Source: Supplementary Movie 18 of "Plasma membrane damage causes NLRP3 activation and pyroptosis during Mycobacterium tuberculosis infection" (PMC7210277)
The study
The authors infect human macrophages with Mycobacterium tuberculosis (Mtb) and use live single-cell imaging and electron microscopy to study membrane integrity, inflammasome activation and cell death.

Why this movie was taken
It follows cytosolic calcium together with a marker of phagosome integrity in infected cells. The cells are THP-1 human macrophages (PMA-differentiated monocytic line) expressing Gal3-SNAP, labelled with the far-red SiR dye. Widefield time-lapse, two panels of the same field. Left: galectin-3 (magenta), which binds glycosylated proteins normally confined to the inner side of the phagosomal membrane and is used as a marker of ruptured phagosomes, and Mtb expressing blue fluorescent protein (blue). Right: Calbryte-590 (grey), a calcium indicator that is brighter when cytosolic calcium rises. The printed clock runs from 0.0 to 7.8 min over 40 frames, about 12 s apart if evenly spaced; it is not stated how long after infection 0.0 min is. Scale bar 10 µm. No inhibitor is mentioned; the exact Mtb strain is not stated for this movie.

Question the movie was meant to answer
Do the galectin-3 and calcium signals change during the film, where and when, and is there any relation between them and the bacteria?

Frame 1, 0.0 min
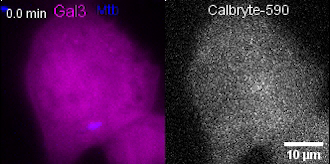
The macrophage is at rest around its bacterium, with no clear sign yet that the phagosome has been breached. A macrophage normally seals Mtb inside a phagosome, whose sugar-bearing glycoproteins face the lumen, out of reach of galectin-3 in the cytosol. In other work, virulent Mtb uses its ESX-1 secretion system, with the lipid PDIM, to damage this membrane [PMC7377490]. A hole would expose those sugars and concentrate galectin-3 on the phagosome. Cytosolic calcium is held near 100 nM by pumps, far below the extracellular level and that of the ER and lysosomal stores, so a leak in the plasma membrane or from a store could raise it sharply. The film tests whether galectin-3 recruitment and calcium change together, and in what order.

Here galectin-3 is spread through the cytosol, with only a faint excess, roughly 10–15%, over the bacterium. This is too weak and shapeless to call a coat, so the phagosome is probably intact, though slight damage before the film began is possible. The Mtb body is about 3–4 µm long, consistent with one bacillus or a few, and lies near the cell's edge, beside a neighbouring macrophage; widefield cannot prove that it is internalised. Calbryte-590 is dim and diffuse, fitting low resting calcium. One slightly brighter central spot lies away from the bacterium, and may be dye in an organelle.

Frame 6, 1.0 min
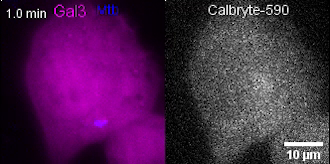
The macrophage keeps calcium at rest and shows no new sign of phagosome rupture, while its cytoplasm and margin stay active. Galectin-3 remains diffuse, and its faint excess over the bacterium does not grow into a coat or spot. Calbryte-590 changes no more than its noise, and its hazy central brightening persists, which fits dye held in or around organelles better than a brief calcium release.

The bacterium first barely moves, then from about 0.4 min shifts roughly 2 µm toward the neighbouring macrophage. Mtb has no flagella, so the host is probably carrying it, either by motors pulling the phagosome along microtubules or by local cytoplasmic flow. A second bacterium outside the cell instead jumps about and leaves view, as expected of one drifting freely. This contrast favours the first being held by the cell, though not necessarily inside it. The spiky free margin also reshapes: the part farthest from the bacterium pushes outward by about 2–3 µm, while the rest holds its place. This is probably actin-driven ruffling and protrusion, so the cell still looks viable.

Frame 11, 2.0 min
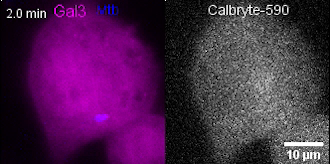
The macrophage still shows neither new phagosome damage nor a calcium rise. Galectin-3 remains diffuse, and its faint excess over the bacterium is unchanged since the start. Calbryte-590 varies only within its noise, and the hazy central brightening stays put.

The bacterium has changed course. It moves about 1.5 µm away from the cell's edge and into the body, fastest around 1.4–1.6 min and slower afterwards. This average, near 0.025 µm/s, is far below the usual speed of a motor-driven run, so slow dragging by cytoplasmic flow or cell-shape change, or short, interrupted motor pulls, seems likelier. Movement inward strengthens the case that the host holds it.

Several round voids that exclude galectin-3 become clearer near the free margin. They are probably vacuoles such as macropinosomes or endosomes, still sealed because no galectin-3 lines or fills them. The opposite margin retracts a little, by about 0.5–1 µm, and the edge facing the gap beside the neighbouring macrophage also withdraws, while the spiky side advances by up to about 1–2 µm in places. This fits continued cortical remodelling in a living cell.

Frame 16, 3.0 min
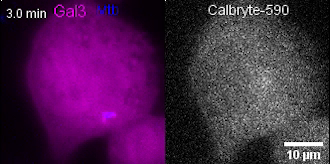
The macrophage's phagosome is probably beginning to lose its integrity beside the bacterium, while cytosolic calcium stays at rest. From about 2.4 min a small galectin-3 accumulation appears at the trailing end of the Mtb. It is clearer by 2.8–3.0 min and moves along with the bacterium, so it is unlikely to be noise. Galectin-3 probably reaches it by diffusion and binds lumenal glycoproteins newly exposed by a local hole. The patch covers only one end, which fits limited damage or a fragment of membrane left behind the bacillus; a separate damaged vesicle lying alongside remains possible.

Calbryte-590 shows neither a whole-cell rise nor a sustained local one at the bacterium, though a small, brief leak from the phagosome could be lost in the noise. If this is rupture, its onset does not need a detectable prior cell-wide calcium rise within this film.

The bacterium creeps about 2 µm back toward the neighbouring macrophage's side at a similar slow pace, and the vacuoles away from it gain no galectin-3.

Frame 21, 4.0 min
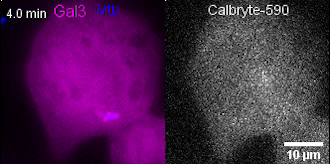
The phagosome damage is probably spreading, because galectin-3 keeps building up around the Mtb instead of fading. The patch, at one end at 3.0 min, brightens and by 3.4 min overlaps most of the bacillus. Its size then changes little, but by 4.0 min a faint irregular extension reaches about 1–2 µm into the cell beyond the trailing end. More lumenal glycoproteins are probably becoming exposed, and galectin-3 binds and cross-links them. The extension may be torn phagosomal membrane or a damaged vesicle alongside; widefield cannot separate these. The persistence of the signal makes rupture likelier than it seemed at 3.0 min.

Cytosolic calcium stays at rest: Calbryte-590 rises neither across the cell nor detectably at the bacterium, and the central haze, roughly 10 µm away, only flickers. A leak small enough to be quickly buffered could still be missed. Low calcium argues against a large hole in the plasma membrane, and the vacuoles still exclude galectin-3 and gain no coat, so detectable damage is confined to the Mtb site.

The bacterium now moves less than 1 µm. Meanwhile the free margin opposite the gap spreads outward by up to about 3 µm and loses its spikes, as expected if a thin sheet of cytoplasm is advancing.

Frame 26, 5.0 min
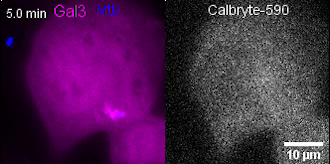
The damaged membrane around the Mtb is probably opening further, or damaged fragments are gathering, because galectin-3 accumulates faster from about 4.4–4.6 min, and the patch roughly doubles in area by 5.0 min. The faint extension seen at 4.0 min becomes a bright, lobed patch reaching about 2–3 µm inward from one end of the bacillus. Galectin-3 is thus now concentrated beside the bacterium as well as on it, which fits torn phagosomal membrane crumpling or being pulled aside, perhaps helped by galectin-3 cross-linking its glycoproteins. A separate damaged vesicle remains possible. Patch and bacillus shift together by about 1.5–2 µm, so they are probably still attached.

The extracellular bacterium drifts back into view without galectin-3, as expected where no host membrane surrounds it. The vacuoles also gain no coat, so damage remains local. The free margin keeps spreading outward.

Calbryte-590 shows no cell-wide rise. At 4.8–5.0 min it is slightly brighter at the patch than around it, but other parts of the cell vary as much, so this is not yet a calcium signal. More than two minutes after galectin-3 first appeared, sustained damage has not been followed by detectable calcium overload, which argues against a large plasma-membrane leak.

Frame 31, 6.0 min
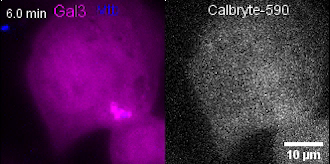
The damaged membrane around the Mtb keeps recruiting galectin-3, and Calbryte-590 now brightens at the same site, probably because calcium is rising there. The galectin-3 patch broadens gradually into a denser, lobed mass about 6 µm long, with the bacillus still at the end nearest the neighbouring macrophage. Patch and bacillus creep about 1.5 µm in that direction together, so the damaged membrane is probably still attached. The vacuoles gain no clear coat.

The Calbryte-590 brightening is a few micrometres wide and sits on the patch, separate from the older central haze. It emerges from the noise at about 5.4 min and by 6.0 min exceeds the surrounding cytosol by about 20%, more than comparable spots elsewhere in the cell vary. It thus becomes detectable about three minutes after galectin-3 first appeared; a weaker earlier rise could have been hidden. A leak through the nearby plasma membrane, or release from the phagosome or a neighbouring store, could cause it. Dye gathering in damaged membrane, or leakage of the galectin-3 signal into this channel, could look similar. The rest of the cytosol stays near rest, so pumps and buffers would be confining any leak.

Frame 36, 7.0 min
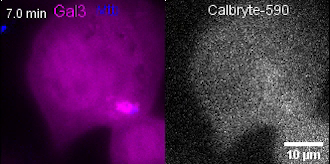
The macrophage seems to be packing the damaged phagosome membrane into a tighter mass while a local Calbryte-590 rise persists on it. The lobed galectin-3 patch becomes compact, mostly after 6.4 min, and the bacillus projects more clearly from its leading end. Torn membrane may be collapsing behind the Mtb as galectin-3 cross-links it, though rotation of the complex could look similar. Fainter galectin-3 haze and specks on the trailing side are probably membrane fragments or small damaged vesicles left behind. Bacillus and patch travel about 2 µm together, so they remain attached.

The Calbryte-590 rise seen at 6.0 min is now at its strongest, roughly 25% above the surrounding cytosol, and its peak stays within about 1 µm of the galectin-3 patch as both move. No comparable spot in the cell gains as much, so it is not random noise. This favours a small local calcium leak, but dye caught in damaged membrane or slight galectin-3 bleed-through could also follow the patch. The rise does not spread, so pumps and buffers may be containing the leak. Without a cell-wide calcium rise or galectin-3 on the vacuoles, damage still appears local.

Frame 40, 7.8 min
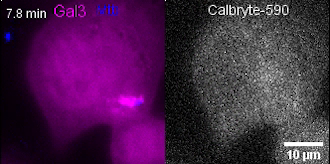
The macrophage keeps the damaged membrane attached to its Mtb, and the local Calbryte-590 rise dims after 7.0 min without disappearing. From about 25% above the surrounding cytosol it falls to about 20%, still more than other spots in the cell vary, and it still travels with the patch. Galectin-3 does not fade at the same time, so simple bleed-through from it is less likely. A small calcium leak that is being resealed, or cleared faster by pumps and buffers, would fit; loss of dye or a change of focus could also dim it.

Galectin-3 stays concentrated in a compact patch. From about 7.2 min a thin galectin-3 rim also lies along one flank of the bacterium, probably damaged phagosome membrane still partly wrapping it, although rotation could expose this view. Faint specks trail behind. The complex moves about 2 µm together, now away from the neighbouring macrophage.

Overall, galectin-3 accumulates at the Mtb from about 2.4 min, and a weak, local Calbryte-590 rise becomes detectable on the same patch about three minutes later. No cell-wide calcium rise comes before or after, so local phagosome damage here need not bring calcium overload within about five minutes.

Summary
The macrophage confines Mtb in a phagosome whose lumenal glycoproteins are hidden from cytosolic galectin-3, while pumps hold cytosolic calcium low. Galectin-3 shows only a faint, steady excess over the bacillus until about 2.4 min, when a small accumulation appears at its trailing end, probably marking the first detectable increase in phagosome damage. It overlaps most of the bacillus by 3.4–4.0 min, grows faster after about 4.4–4.6 min and forms a lobed mass about 6 µm long by 6.0 min. The mass then compacts behind the bacillus, probably as torn, cross-linked membrane that remains attached. Bacterium and patch move together, about 12 µm net over the film. Calbryte-590 never rises across the cell, but from about 5.4 min it brightens on the galectin-3 patch, peaks at about 6–7 min and is weaker, though still present, at 7.8 min. The vacuoles gain no galectin-3 coat, and the cell spreads its free margin instead of collapsing, so damage appears local and the cell survives the film.

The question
Both signals change, and both changes are at the cell-associated Mtb. Galectin-3 comes first: it starts to gather at about 2.4 min, is clear by 2.8–3.0 min and strong at 6.0–7.8 min. The extracellular bacterium gains none. Calbryte-590 follows: a local rise of about 20–25% over the surrounding cytosol becomes detectable about three minutes later, lies within about 1 µm of the patch and moves with it. This fits a small calcium leak at the damage site, although dye trapped in membrane or some galectin-3 bleed-through is not excluded. A weaker, earlier calcium signal could have been lost in the noise, so the order of the first detectable changes may not be the order of the first leaks.

There is no cell-wide calcium rise. In a companion film of the study, Calbryte-590 nearly doubles across an Mtb-infected macrophage within about a minute as ALG-2 gathers at the bacteria, so the dye can report a large entry. Its absence here argues against a large plasma-membrane leak in this cell. Mtb as the cause of damage, and later calcium entry, remain untested by this one cell.

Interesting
Galectin-3 builds up mostly behind the bacillus, whose leading end projects from the patch by 7.8 min. Mtb may be leaving its phagosome through a one-sided breach, or a damaged vesicle may be attached. I am moderately sure of the asymmetry, but not of its cause. Correlative electron microscopy of the same cell, or a second phagosome-membrane marker, could decide.

The complex moves inward and along the cell at roughly 0.03 µm/s on average, before and after damage begins. The host is probably carrying it by cytoplasmic flow or intermittent motors, and tension might help tear the membrane. The movement is clear, but the link to rupture is speculative. Nocodazole or actin inhibitors, with rupture timing scored, would test it.

The local Calbryte-590 rise comes late and weakens while galectin-3 stays. Calcium recruits ALG-2 to membranes, which can assemble the ESCRT repair machinery [PMC9436306], so a leak being resealed is one reading. I am fairly confident of the brightening, less so that it is calcium. Calcium-free medium, a calcium-insensitive dye and an ALG-2 reporter in the same cell would test it.

Diffuse galectin-3 in this cell falls by about 15% from about 3 min onward, while the neighbouring macrophage's does not, so bleaching is unlikely. The patch may be using up the cytosolic pool, or the cell may be thinning as it spreads. A second, inert cytosolic marker would separate these.

